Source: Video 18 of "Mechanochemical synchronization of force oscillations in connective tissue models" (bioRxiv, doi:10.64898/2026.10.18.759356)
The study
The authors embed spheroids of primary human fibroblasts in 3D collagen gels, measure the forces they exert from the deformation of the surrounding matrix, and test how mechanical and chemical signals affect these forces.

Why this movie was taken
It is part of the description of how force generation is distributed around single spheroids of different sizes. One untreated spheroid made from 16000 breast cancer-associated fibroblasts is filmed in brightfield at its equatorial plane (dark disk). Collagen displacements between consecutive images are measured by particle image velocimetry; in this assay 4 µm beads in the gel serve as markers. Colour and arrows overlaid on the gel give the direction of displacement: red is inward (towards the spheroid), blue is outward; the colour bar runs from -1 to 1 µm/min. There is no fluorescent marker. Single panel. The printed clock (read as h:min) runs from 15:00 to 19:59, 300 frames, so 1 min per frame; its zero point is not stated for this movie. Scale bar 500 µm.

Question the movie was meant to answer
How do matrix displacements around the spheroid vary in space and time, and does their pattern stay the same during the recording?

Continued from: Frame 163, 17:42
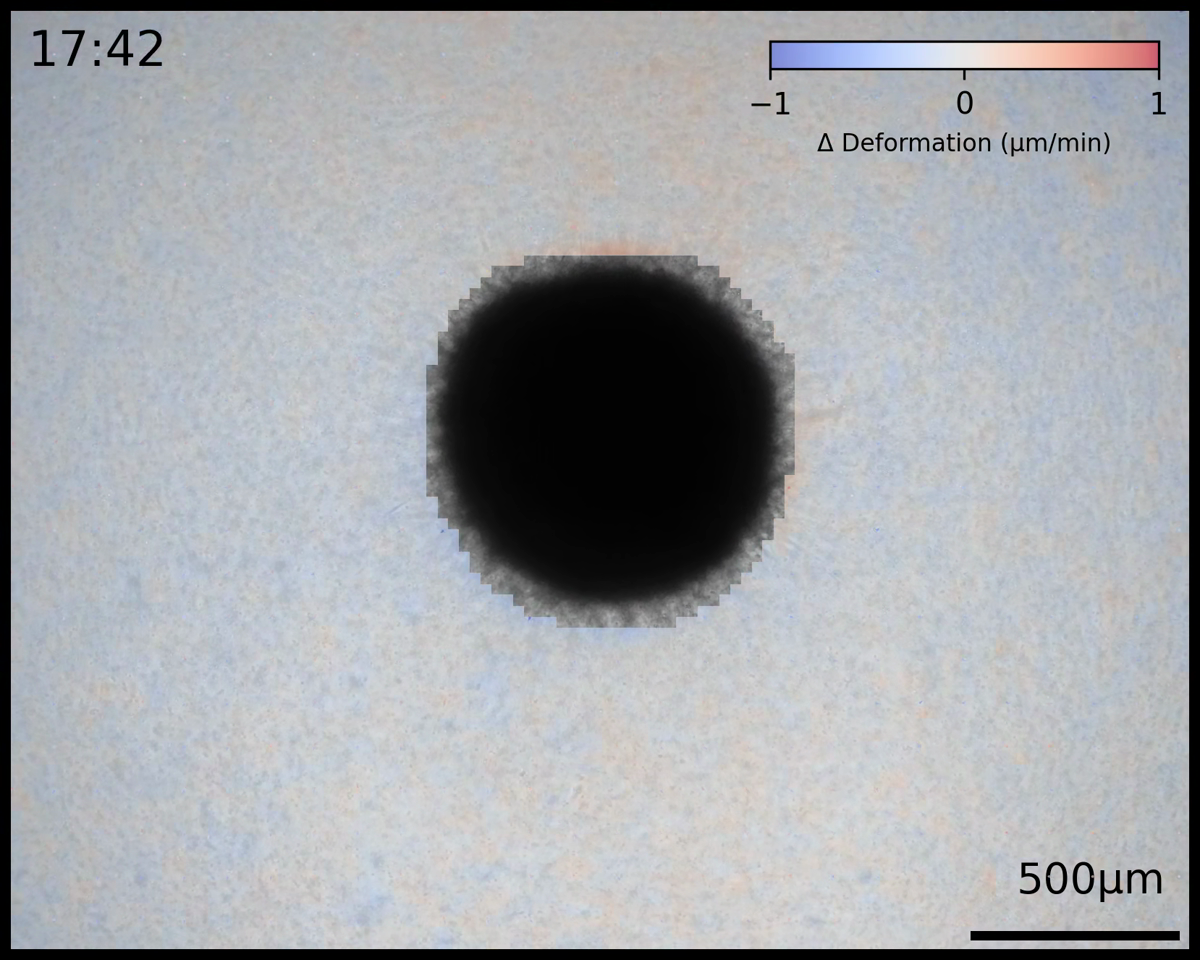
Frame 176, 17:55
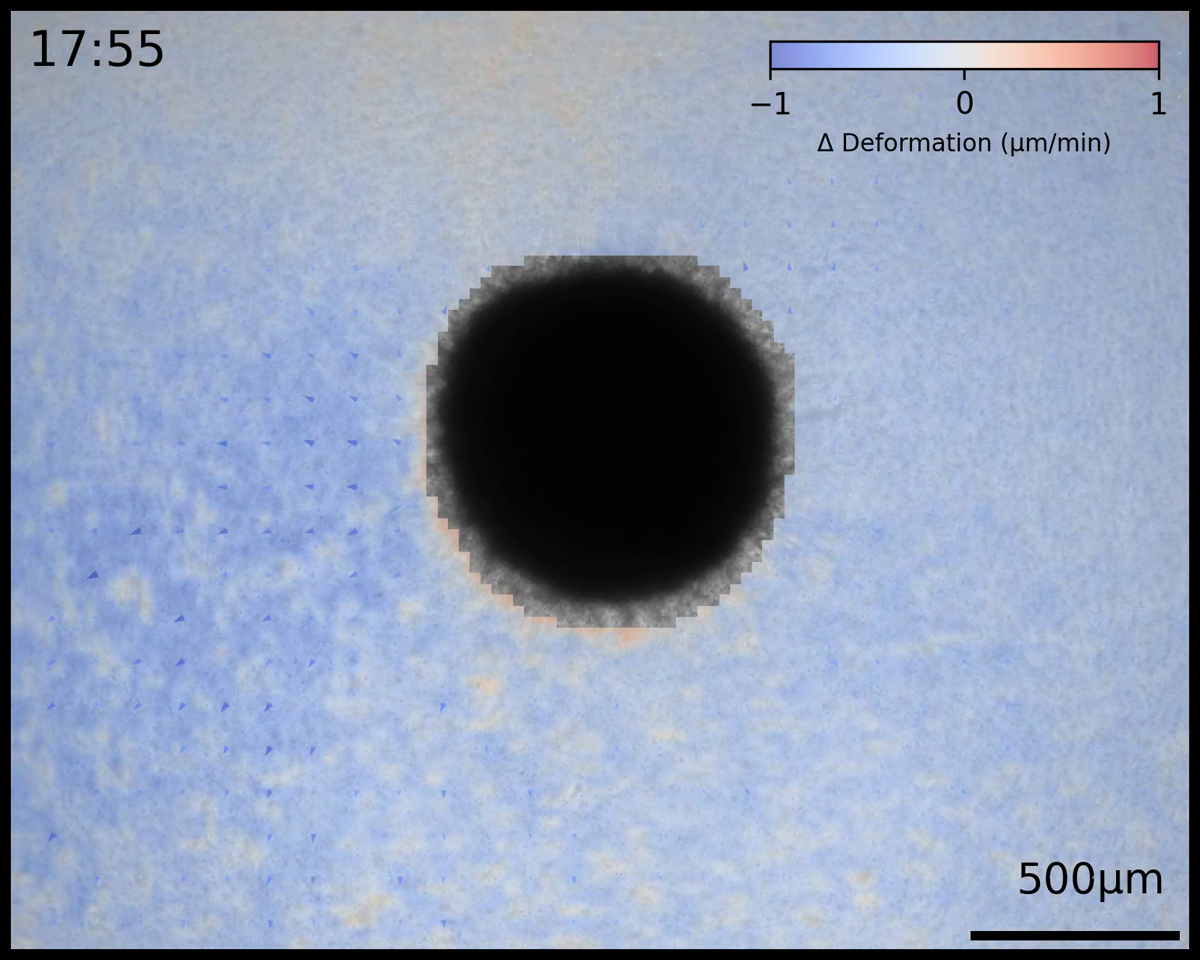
The fibroblasts tighten the gel once more and then fire a contraction that runs from one pole to the other. Collagen converges gently from nearly all sides from 17:44 to 17:51 at about 0.2 µm/min. At 17:52 the surge starts beyond the opposite pole. By 17:53 it has moved to both flanks, where gel moves inward at about half a µm/min, while gel beyond the starting pole slows to a mottled near-standstill. At 17:54 it is concentrated beyond the favoured pole and the sides next to it, and the starting pole has begun to recoil.

The symmetric split onto both flanks and the meeting at the far pole are what a wave of actomyosin contraction spreading both ways from one site should look like from its equator. Along one flank, collagen moves fast right up to the rim, as traction on nearby fibres would predict.

By 17:55 most of the gel moves outward; only the favoured pole, reached last, remains near zero or slightly inward. Release thus follows contraction by a minute or two at each place. A sideways sample shift would not produce this order. The rim fringe again opposes the neighbouring gel, and the spheroid shows no compaction.

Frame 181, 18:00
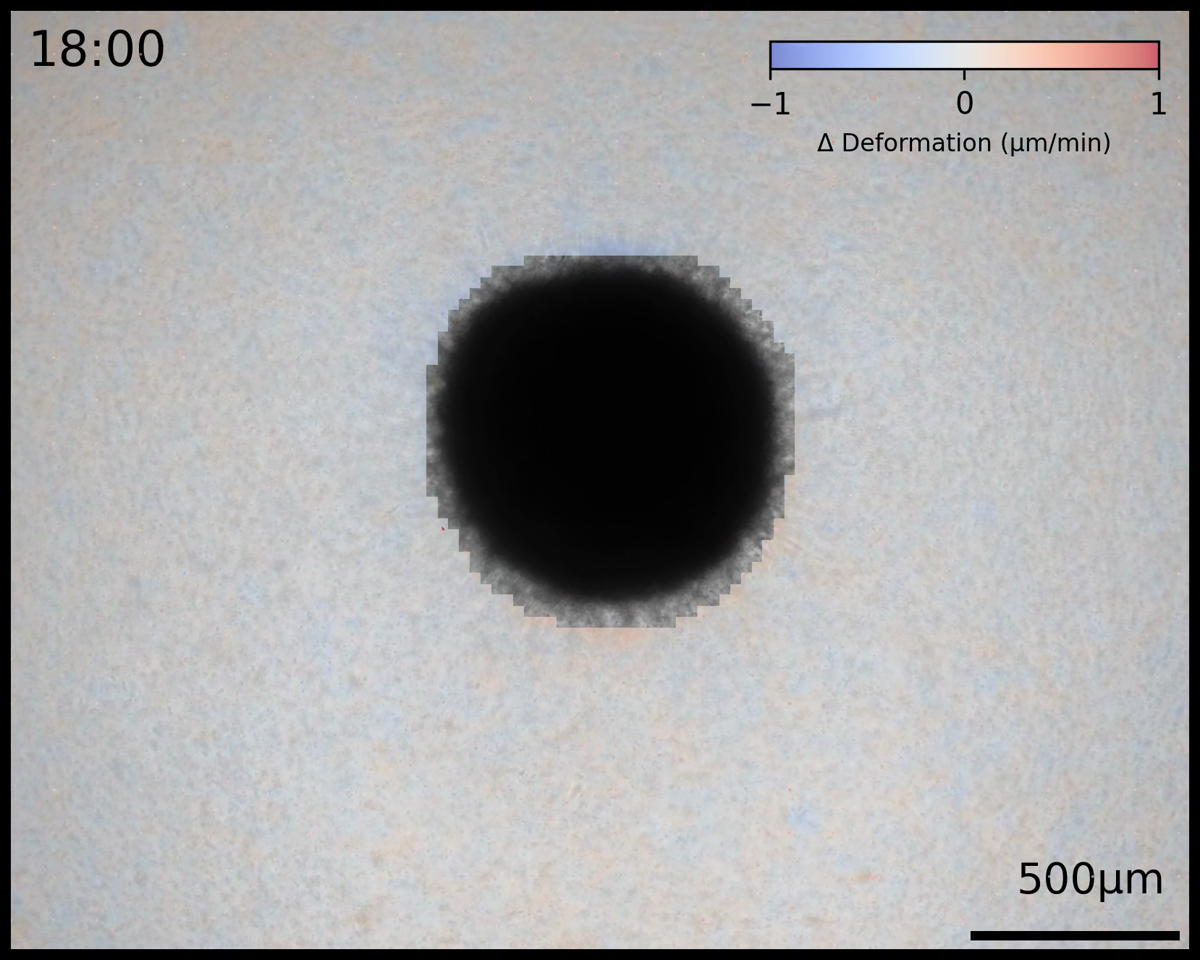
The recoil peaks and then runs down, leaving the spheroid's pull and the collagen's resistance close to balance by 18:00. At 17:56 the whole gel moves outward at about 0.55 µm/min, and the sector beyond the favoured pole, near zero or slightly inward a minute earlier, becomes the fastest, at nearly 0.9 µm/min. That sector was the last to contract, so the collagen there is released last and from the freshest stretch. It stays fastest as motion declines through 17:58, and only weak outward motion remains at 17:59.

Fibroblasts dropping their tension, followed by viscoelastic recoil of the loaded network, would decay this way. The speed just beyond the rim is close to that farther out, apart from a thin fringe at the mapped edge. The peak comes 18 minutes after the last one, within the usual spread of the beat.

The inward fringe moves between sides of the rim from minute to minute. At 18:00 a faint outward patch at one pole faces a faint inward patch at the other, which suggests an edge-tracking error or a very small shift of the spheroid rather than local pulling. The spheroid does not visibly compact, and steady tension would be invisible here.

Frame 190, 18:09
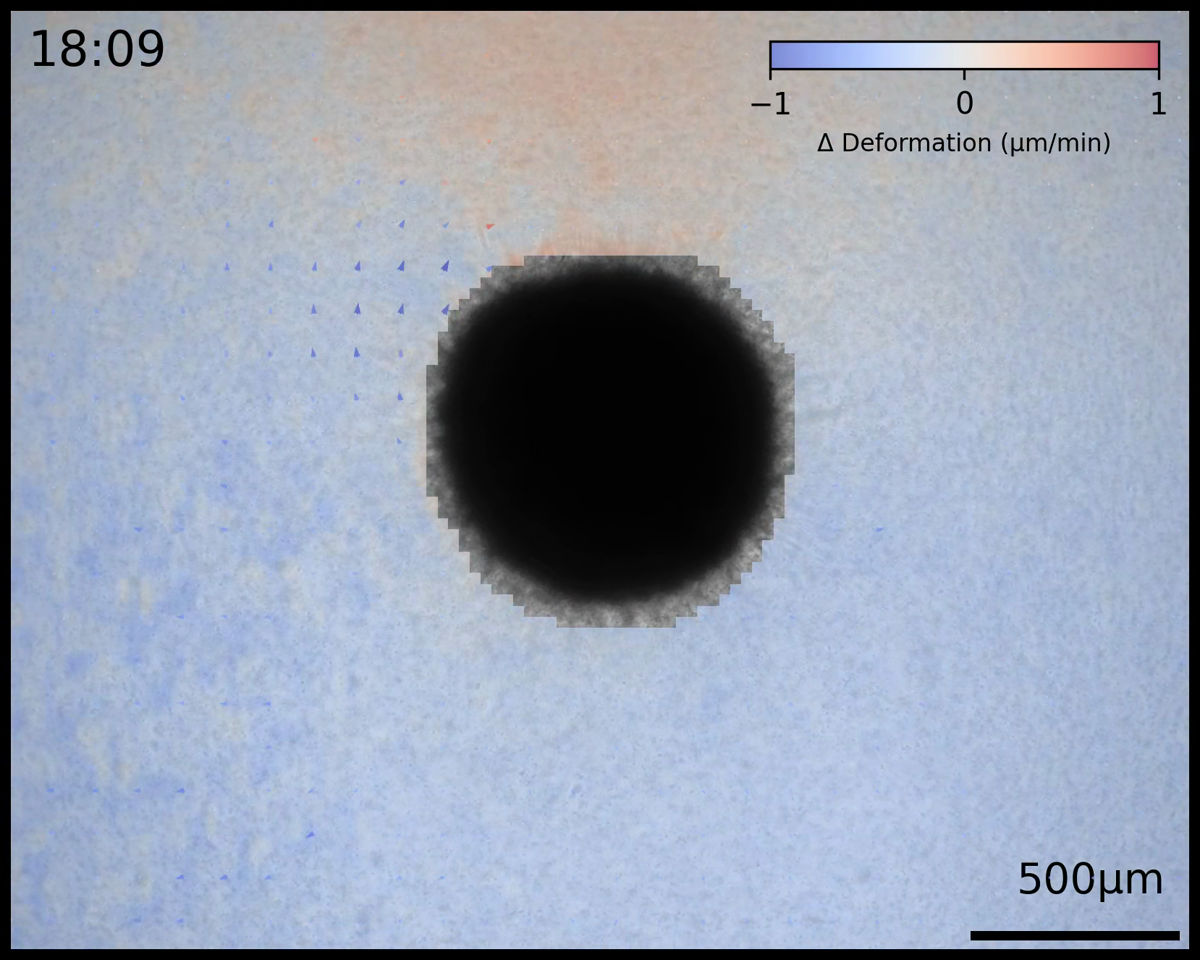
The contraction now travels around the spheroid in one direction only, so the matrix tightens and recoils sector by sector. Gentle inward drawing on all sides at 18:02 becomes concentrated beyond the favoured pole by 18:04 and along the adjoining flank at 18:05. By 18:06–18:07 the inward band has moved on to the opposite pole, and it reaches the other flank at 18:07. Outward motion follows behind it: first along the first flank, then at 18:08 beyond the opposite pole, and at 18:09 along the other flank. By then the favoured pole is weakly inward again.

This is a change of mode. Earlier pulses split and ran both ways until the fronts met, which ends the activity everywhere at about the same time. Here one front seems to be missing, perhaps because cells on that side had not recovered enough to contract. The surviving front, clockwise as imaged, then finds rested cells ahead of it.

Because release is staggered, the gel's mean recoil reaches only about 0.2 µm/min, a third of the usual. Near the rim, arrows at the borders run along the surface, as expected where contracting cells drag gel from resting neighbours. Temperature or focus cannot explain the sequence. The spheroid shows no compaction.

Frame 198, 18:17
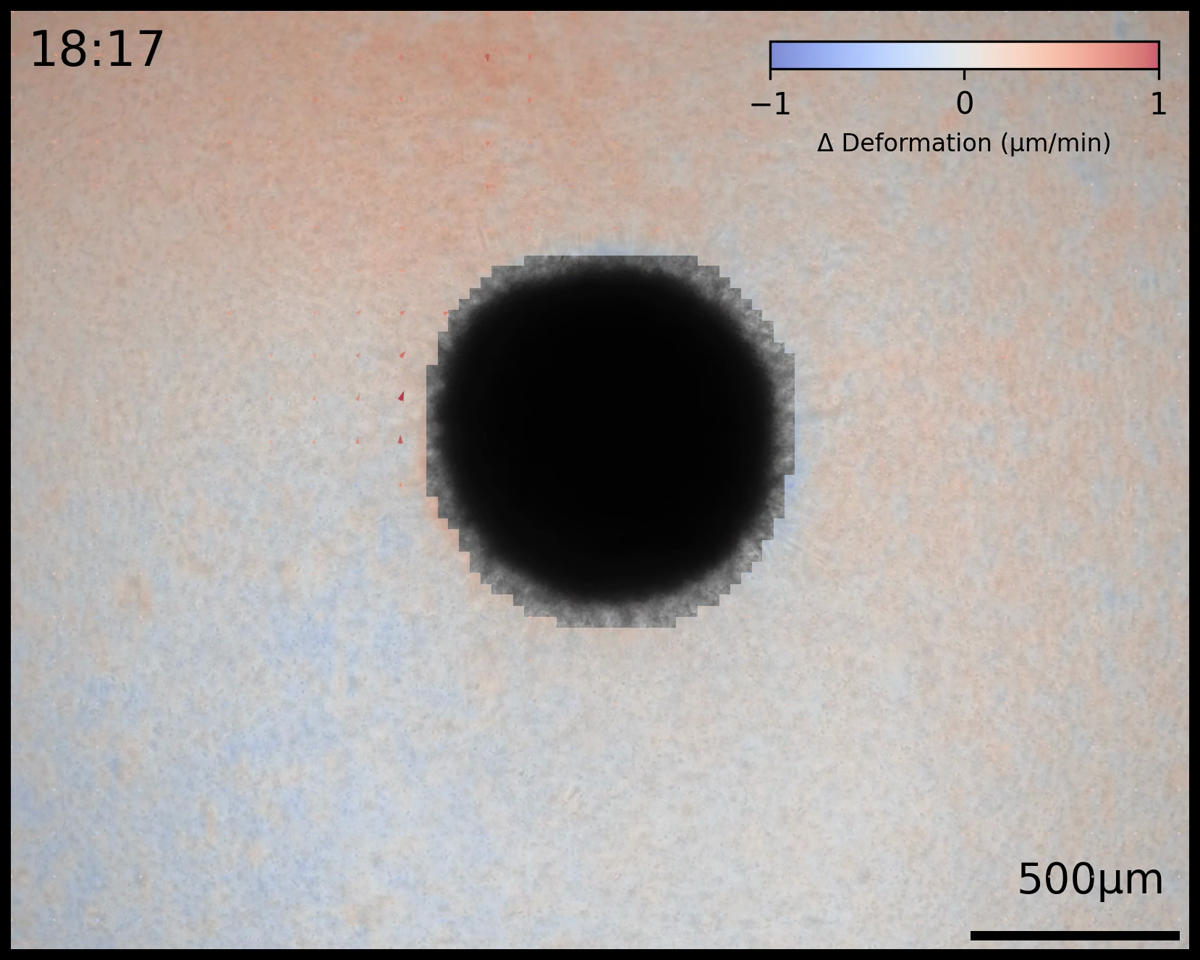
The one-way wave goes around again, weakly at first and then with a strong surge. From 18:09 to 18:12 the outward sector moves across the favoured pole and toward the next flank as the rest of the gel quietens, and faint inward motion slides ahead of it along that flank and then to the opposite pole at 18:13. By 18:15 gel beyond the opposite pole is clearly drawn in; at 18:16 the band lies along the other flank, at about 0.4 µm/min or more and much of it straight toward the spheroid; by 18:17 it has reached the favoured pole, while part of the opposite side moves faintly outward.

The inward sector has therefore made one clockwise circuit in about 8 minutes since 18:09. No field-wide tightening and recoil of the earlier kind intervenes. A contraction wave that keeps finding recovered fibroblasts ahead of it can circulate without a pause, whereas the earlier pulses died out where their fronts met.

The weak first half suggests that many cells there were still recovering. Neighbouring sectors move in turn, not opposite sides together, so sideways sample shifts are a poor explanation. The rim fringe again opposes the fast flank, and the spheroid shows no compaction.

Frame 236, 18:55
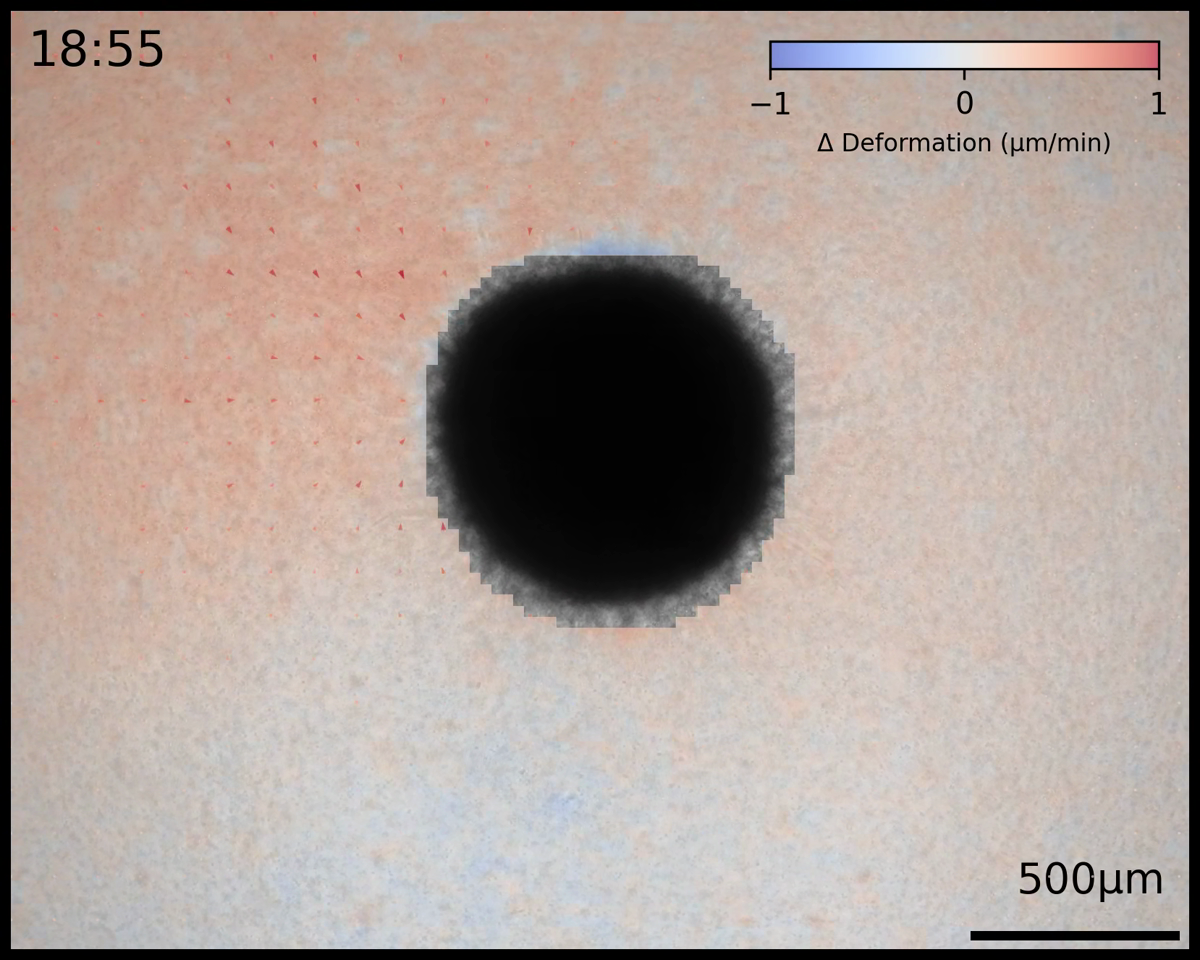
A band of inward pull keeps circulating around the spheroid, always clockwise as imaged, so the pattern is ordered in space but not fixed. It passes the flank next to the favoured pole at 18:19, 18:27, 18:34, 18:43 and 18:50, then the opposite pole, the other flank and the favoured pole, nearly five circuits by 18:55. Each takes about 8 minutes. With a circumference of about 2.5 mm, the contraction advances at roughly 0.3 mm/min along the surface.

An outward sector follows behind the inward band by about 2 minutes, so each group of fibroblasts appears to pull briefly and then release while its neighbour takes over. Tension through the collagen, cell contacts or calcium signalling could pass the trigger on; none is imaged.

A sample shift of rotating direction would also pair inward with outward, but would move near and far gel alike. Here the strong arrows at the borders cluster near the rim and thin out with distance, and inward motion covers more of the gel than outward. Local traction fits better. No field-wide recoil occurs; because some cells always pull while others rest, the spheroid's mean load on the matrix fluctuates much less. No compaction is visible.

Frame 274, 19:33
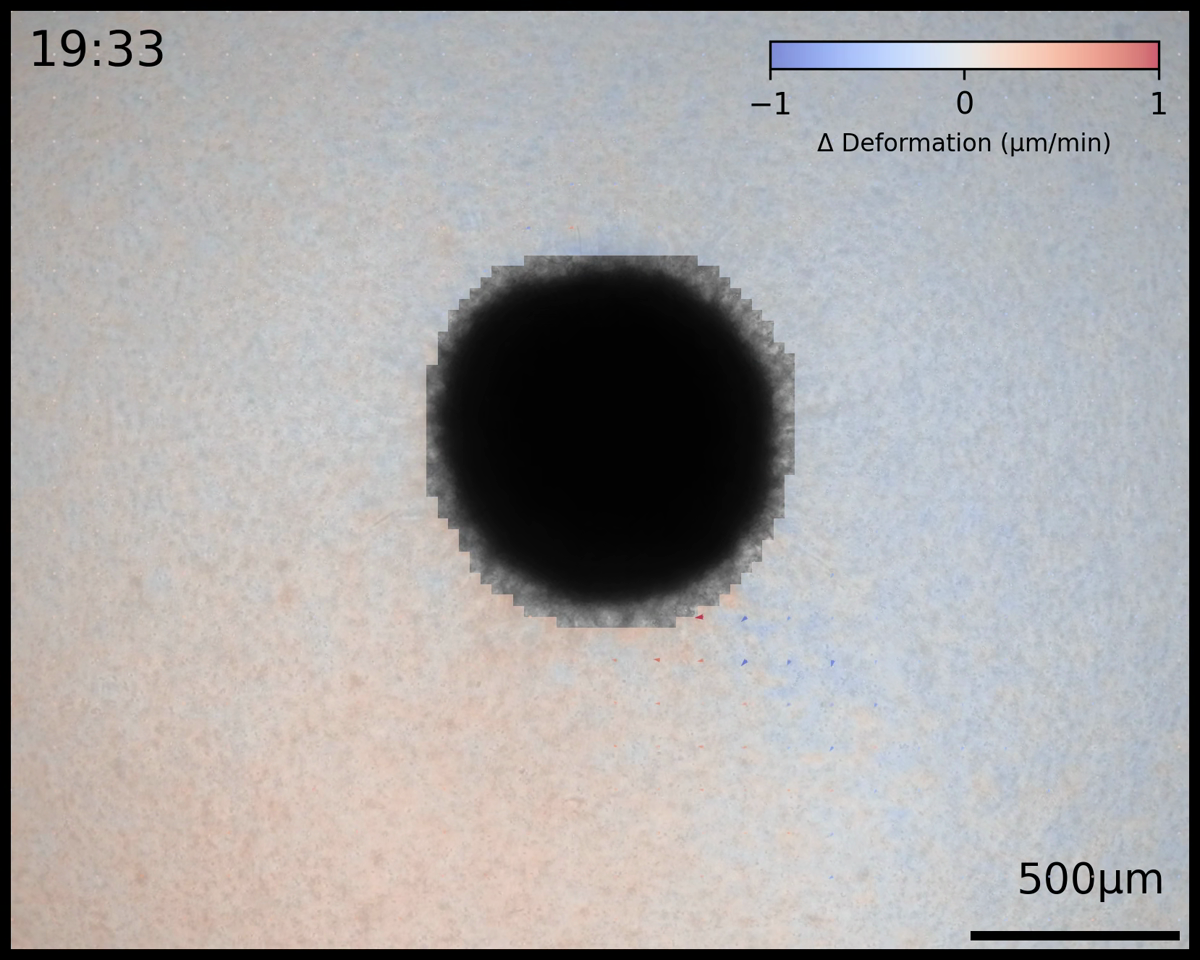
The circulating contraction wave has settled into a steady rhythm, so the activity looks self-sustaining. The inward band passes the favoured pole at 18:56, 19:04, 19:12, 19:20 and 19:29, the next flank about 2 minutes later each time, then the opposite pole and the other flank. Circuits last 8 minutes within a minute either way, always clockwise as imaged.

The fibroblasts at any one place thus contract, release and rest within 8 minutes, much less than the 17–22 minutes between the earlier whole-spheroid pulses. A rotating wave sets its own pace by the time it takes to come around, as in excitable tissues, where models with stretch-triggered contraction and a refractory period give self-sustained spiral waves (PMC12395394). The weak speeds, mostly 0.1–0.25 µm/min in the band, suggest that cells fire before fully recovering or that only part of the spheroid contracts at once.

In another recording of the study a 32000-cell spheroid also changes from whole-field pulses to a one-way wave, in the opposite sense, while the spheroids shown beside it on the same clock do not rotate with it. This argues against a rotating stage drift. The outward sector stays behind the inward one. The spheroid shows no compaction.

